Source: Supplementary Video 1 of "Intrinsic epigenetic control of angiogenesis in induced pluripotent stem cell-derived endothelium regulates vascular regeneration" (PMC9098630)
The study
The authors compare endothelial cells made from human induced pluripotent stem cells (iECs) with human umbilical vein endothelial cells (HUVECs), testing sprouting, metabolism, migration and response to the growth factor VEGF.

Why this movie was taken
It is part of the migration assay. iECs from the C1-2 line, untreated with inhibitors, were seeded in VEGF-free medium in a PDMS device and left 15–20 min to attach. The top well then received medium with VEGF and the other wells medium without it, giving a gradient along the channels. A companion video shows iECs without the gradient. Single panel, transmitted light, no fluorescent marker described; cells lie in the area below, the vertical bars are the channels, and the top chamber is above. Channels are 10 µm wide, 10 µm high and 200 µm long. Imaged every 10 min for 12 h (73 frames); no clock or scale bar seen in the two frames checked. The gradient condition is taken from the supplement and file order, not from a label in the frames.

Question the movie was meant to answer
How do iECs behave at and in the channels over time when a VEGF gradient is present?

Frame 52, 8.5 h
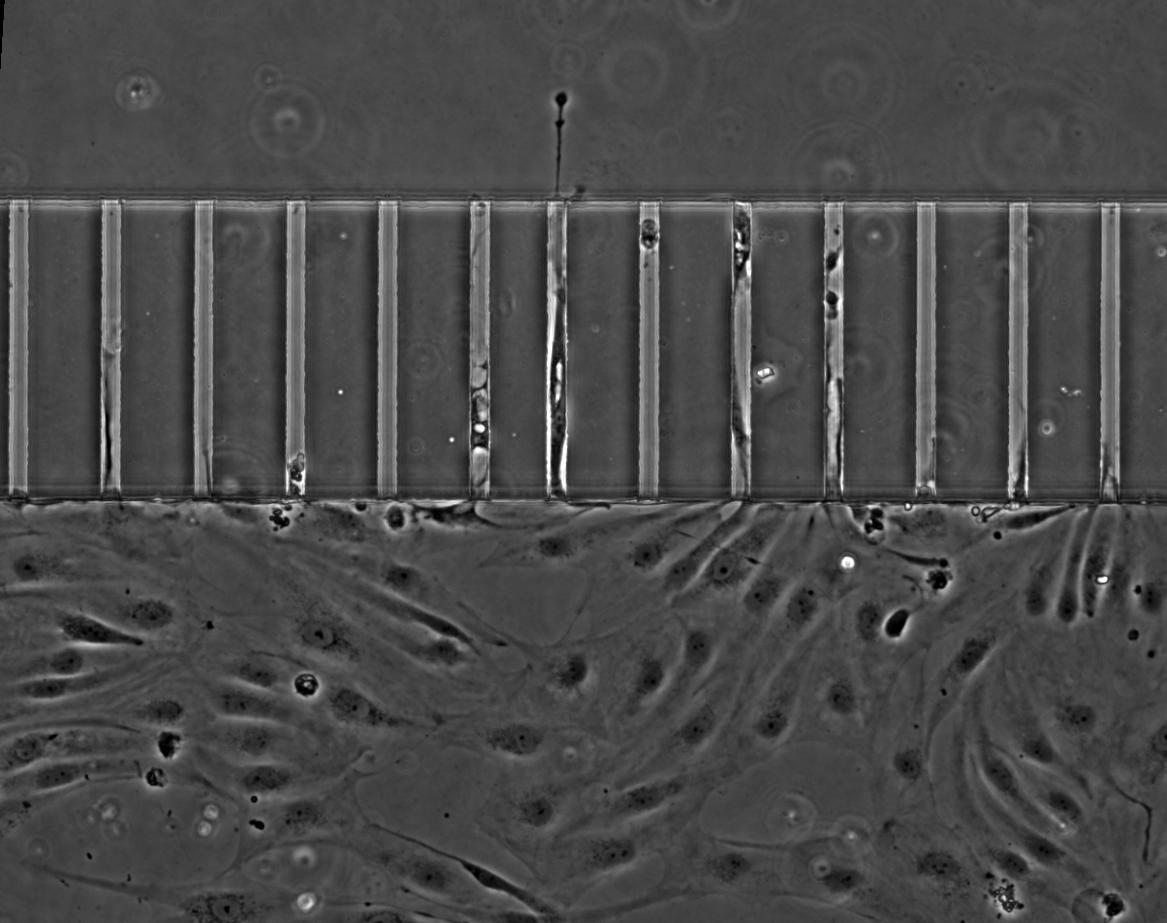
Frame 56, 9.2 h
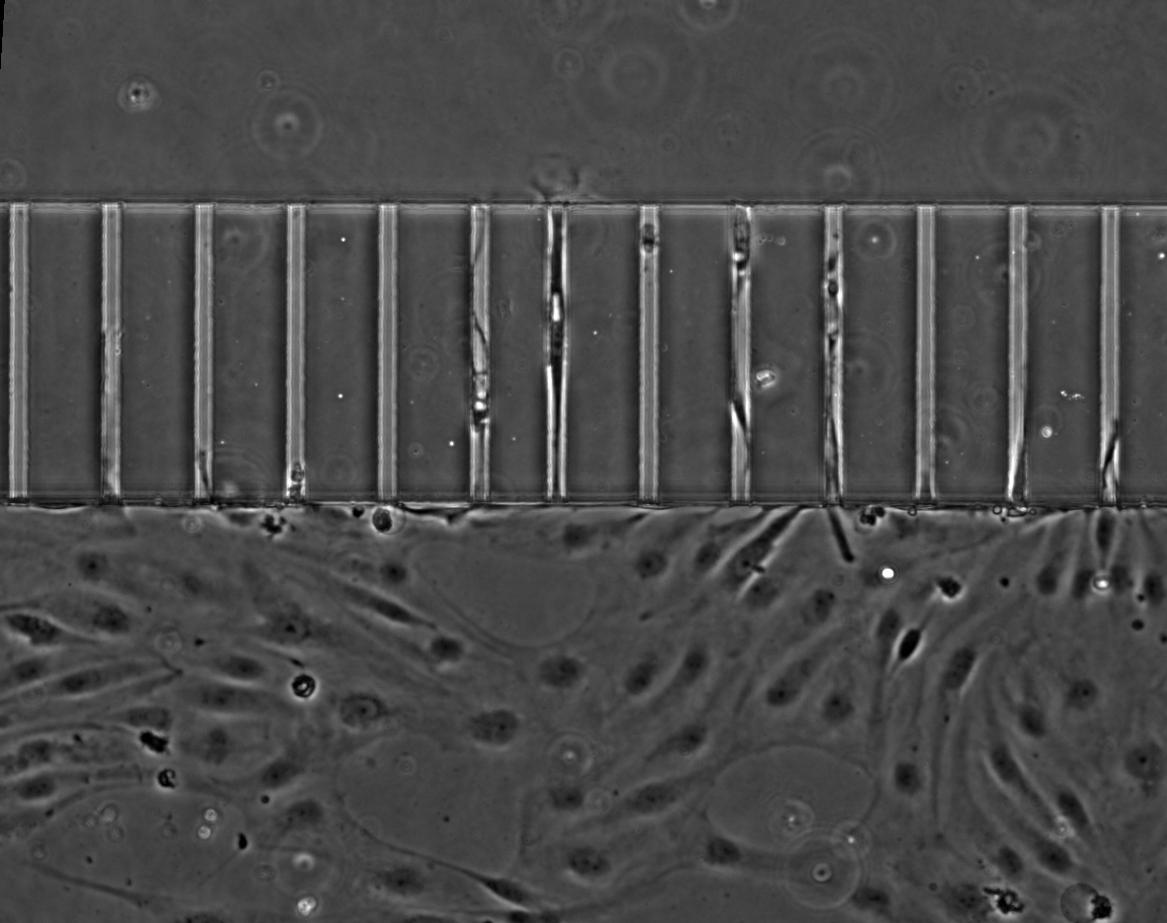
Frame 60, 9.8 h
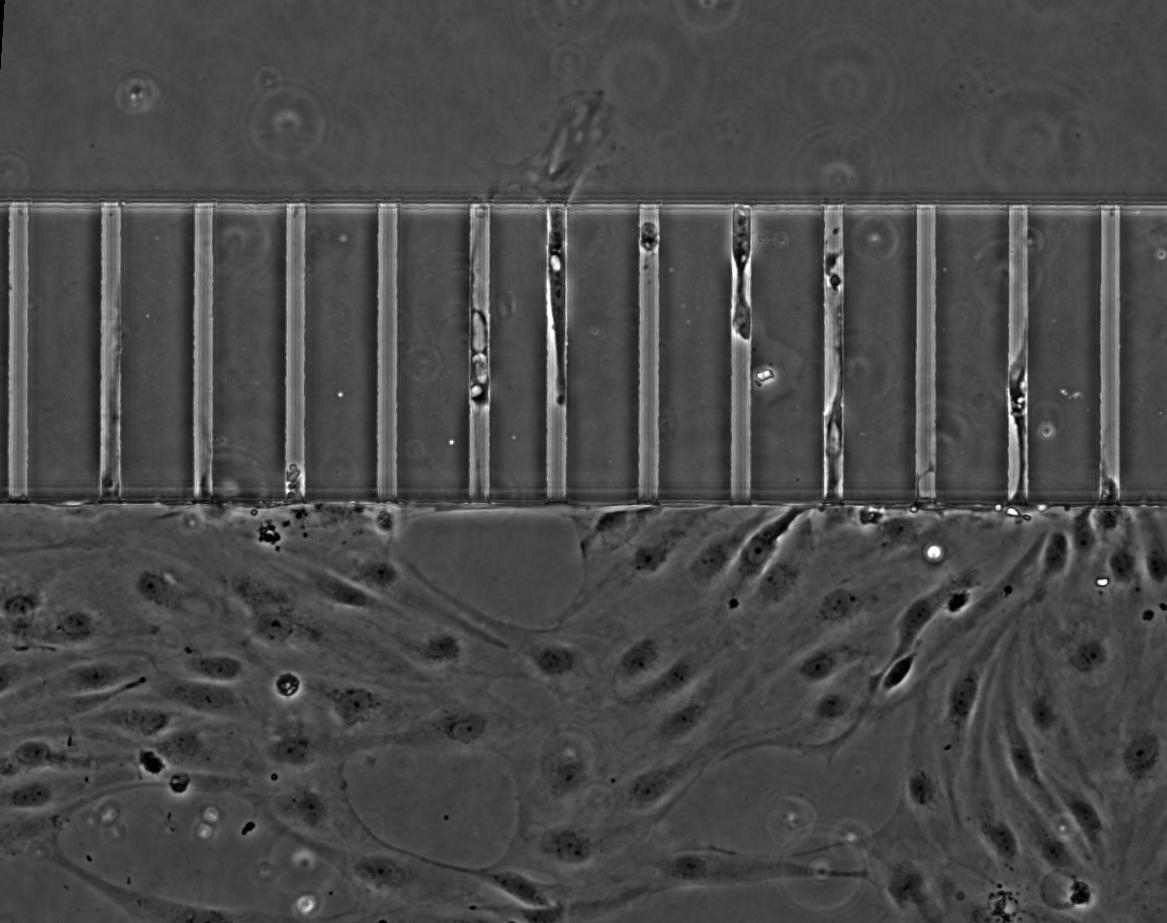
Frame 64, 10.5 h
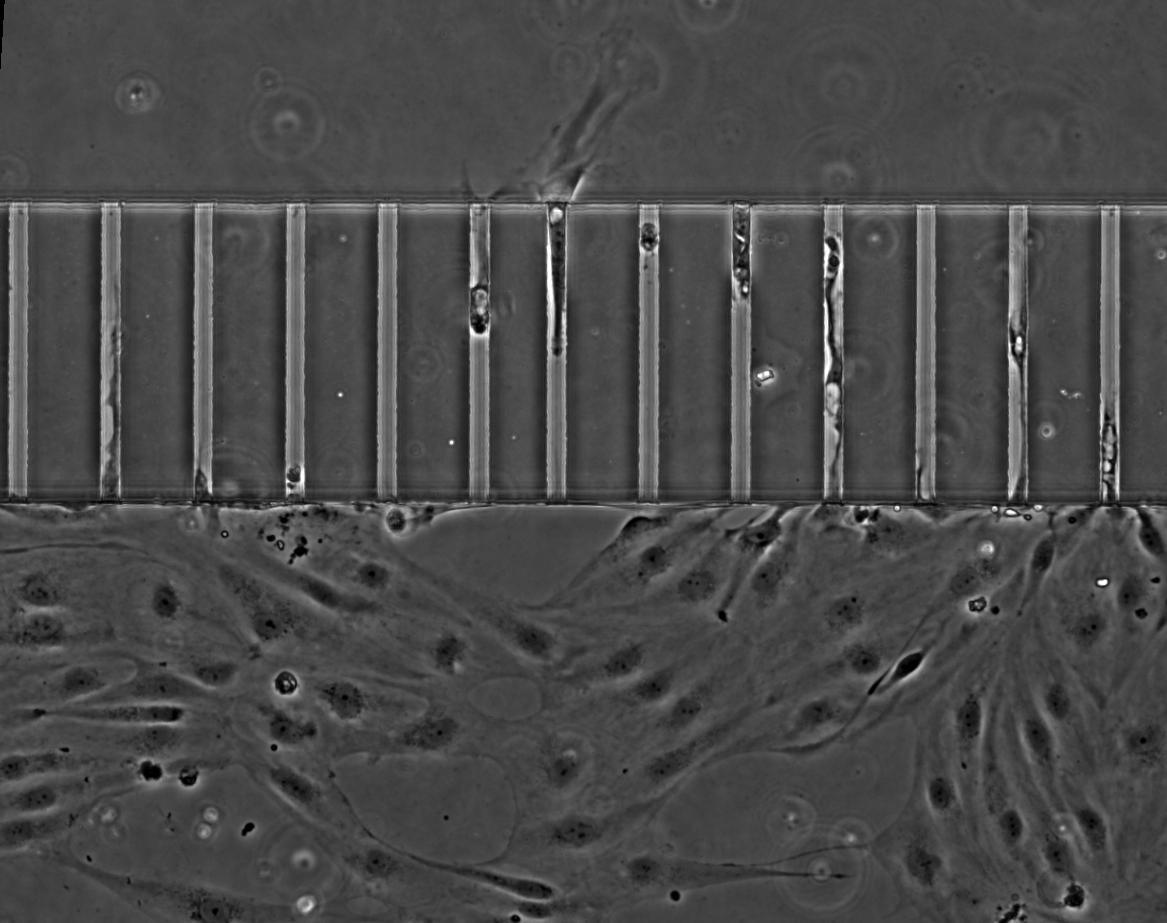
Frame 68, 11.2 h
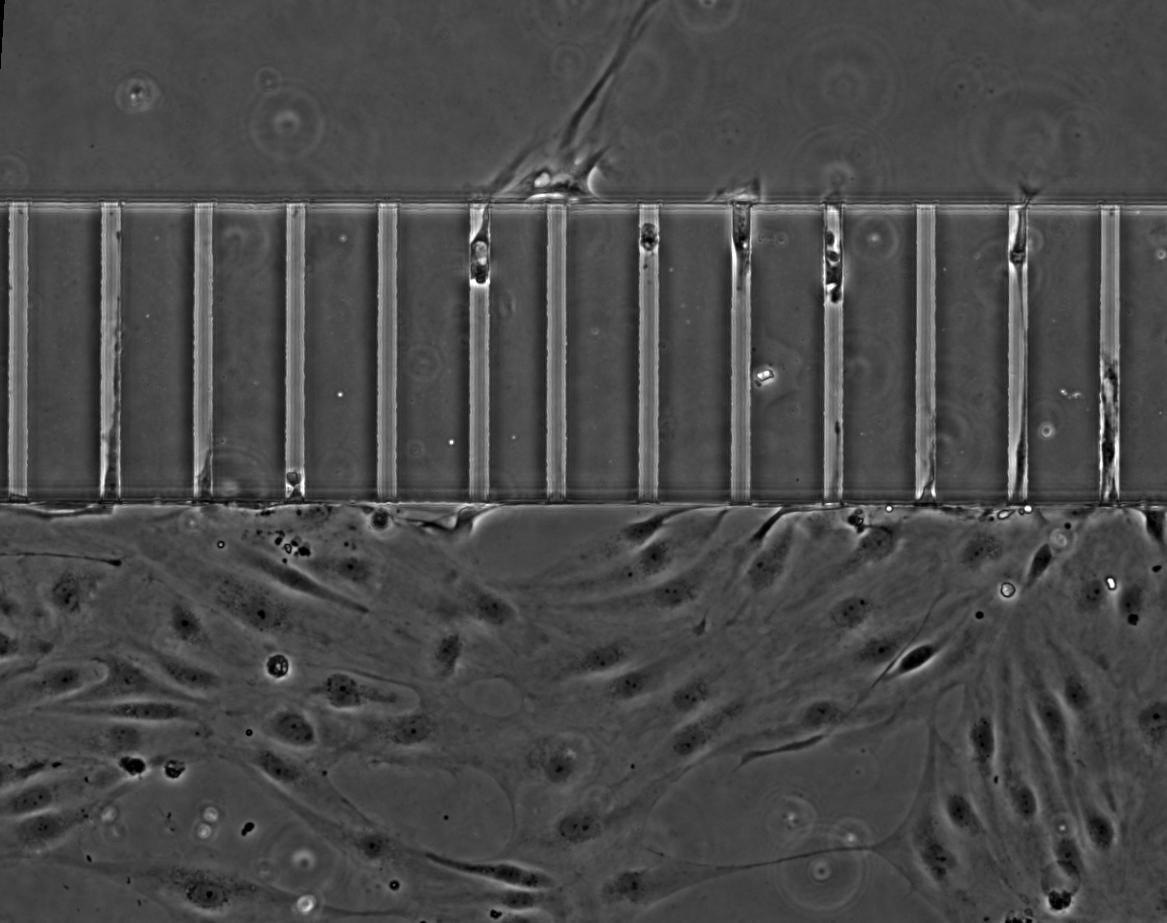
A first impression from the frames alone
Rear release and body transport cluster within about 1.5 hours across separate tunnels. Seen: cells entered and probed at scattered times. Between about 8.8 and 10.3 h, five of them brought in their rears or bodies: just left of the middle (rear leaves the mouth by about 9.2 h, compacts by 10.3 h), middle (9.5-9.8 h), the follower right of centre (9.0-9.8 h), the next tunnel (outside tail gone by 9.8 h) and second from the right (9.2-9.8 h). Smooth-edged gaps in the outside layer enlarge in the same period. Established: a small protein should diffuse along a 200 um channel in minutes, so filling of the channel alone does not explain a 9 h delay. Inference: a field-wide rise in contractility, adhesion ageing or a change in medium or VEGF may trigger release. The first cell right of centre released at about 6.2 h, so synchrony is partial and could be chance with so few cells.

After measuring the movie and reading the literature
Cells in separate tunnels let go nearly together
Blood-vessel cells stretched into narrow tunnels pull in their trailing ends, and three of six do so within about half an hour of film time, but the other three let go hours earlier or over an hour later, which chance could also give.

Two limits come first. The companion movie has no cells in its tunnels, so release has no control or repeat. And nothing that could cause release was imaged.

Endothelial cells made from stem cells were offered narrow tunnels leading toward VEGF. A first reader saw five tunnels in which cells pulled in rears or bodies between about 8.8 and 10.3 h and proposed a shared trigger.

The movements are real, but 3 of 6 rear releases, not five, fall in that window. Kymographs of 13 tunnels and image strips put them at frame 55-56 in tunnel 6, 56-57 for the follower in tunnel 9 and 58-59 in tunnel 7. The tunnel 9 leader let go at about 38. In tunnel 10 an outside tail is drawn in by frame 60, but the rear stays near the mouth to about 64-67; in tunnel 12 the tail stays to about 70.

Chance can give this. Uniform times match 3 in nine frames in 76% of draws, shuffled delays in 31-39%. Some measurements lean the other way: the trio alone has P about 0.09-0.18, an earlier unrestricted shuffle gave 1.7% (33% when delays must fit the movie), and release times spread less than entry-to-release delays (SD 9.9 against about 12 frames). Six cells cannot settle it.

A field-wide trigger has little support. Movement in the layer rises gradually in both movies. The gap by tunnels 5-8 enlarges from about frame 43, before the window, and peaks at 58; the companion opens a gap without transport. A focus dip at frame 56 is shared by both movies, but tunnel 6 moves before it.

The best explanation is separate single-cell cycles in which the front stretches, the rear holds and then retracts (about 65%, inferred). In 3 of 5 scorable cells release follows the front reaching the top by 2-5 frames; tunnels 7 and 10 do not fit. Stick-slip of this kind is known in glioma cells on fibres (PMC9982589). Coupling through the shared gap remains possible, but the tunnel 9 leader left before the gap opened.

The source paper reports elongation followed by body transport, and Fig. 2e plots entry and velocity, not release times. Its "6 hr" still matches frame 54, nominally 8.8 h, so hours are uncertain.

Scoring release against entry and nearby gaps in the authors' roughly 100 tracked cells would decide. On this movie a burst is not established.

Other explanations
1. FIELD-WIDE TRIGGER (contractility, adhesion ageing, medium or VEGF). About 12%. For: the trio; release times spread less than entry delays; layer speed is higher late than at 2-4 h. Against: the speed rise is gradual and also occurs without a gradient; the gap opens before the window and there is no layer-wide step; 3 of 6 releases lie outside; five tunnels with probing cells never release; no medium change is described. Decisive tests (repeat fields, myosin or adhesion imaging, tracer) cannot be run here.

2. LOCAL COUPLING among tunnels 6, 7 and 9 near one opening gap. About 15%. For: all 3 trio members are near it, and the gap grows from about frame 43 to a peak at 58; tunnels 10 and 12, farther right, release later. Against: the tunnel 9 leader, same place, released at 38-39, before the gap; tunnel 8, between 7 and 9, has no entering body; departing cells may make the gap. One gap, so no test of link possible.

3. IMAGING OR STAGE DISTURBANCE. About 5%. A focus dip at frame 56 is shared by both movies (sharpness 5.1 against about 6.5; 5.8 against about 7.7), in the middle of the trio. But the tunnel 6 bulk moves from about 52 and motion lasts many sharp frames. Dips at 31-34 precede the tunnel 9 leader's release at 38-39 by 4-7 frames, with no other release. A jolt is not excluded.

4. LATE FILLING BY VEGF. About 3%. A comparable device formed its gradient within 5 min (PMC12649363), with other channel sizes and controlled flow. The gradient here was not imaged.

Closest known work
Nearest, opened: PMC9982589. Cells on suspended one-dimensional fibres move by stick-slip: the leading edge keeps growing and the trailing edge retracts "in a slingshot manner"; its model has adhesions at each end and cell elasticity. Same: long front growth, then delayed rear release. Differs: glioma cells, fibres, no VEGF, and no timing across neighbours in the passages read. What would be left as new is only synchrony across tunnels, which is not established here.

PMC7380942 (opened): RhoGTPase waves from the front trigger rear retraction within one cell (MDA-MB-231). Same: internally timed release. Differs: nothing across separate cells in the passages read.

PMC12649363 (opened): gradient set within 5 min in a similar device and stable for 5 h; bears only on VEGF filling.

PMC6863396 (not opened, abstract opening): membrane tension and rear retraction in 3D matrix.

Seven searches showed no paper on synchronised rear release across separate channels; this is not proof of absence.

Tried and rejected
Automatic rear detection by fixed threshold failed near the mouth and where debris lies (tunnels 1, 4, 6, 10, 13), so release frames come from kymographs and strips, ±1-2 frames. A loose gap threshold included thin flat cells; a stricter one calibrated on the empty top chamber replaced it. The first shuffle used rough entry frames; its unrestricted result favours clustering (1.7%) but includes delays running past the movie's end, and limited to those that fit it is 33%. It is reported, not dropped. The in-window shuffle of a check is uninformative (nearly every permutation passes). Alignment to front arrival holds in only 3 of 5 scorable cells. No repeated frames were found.

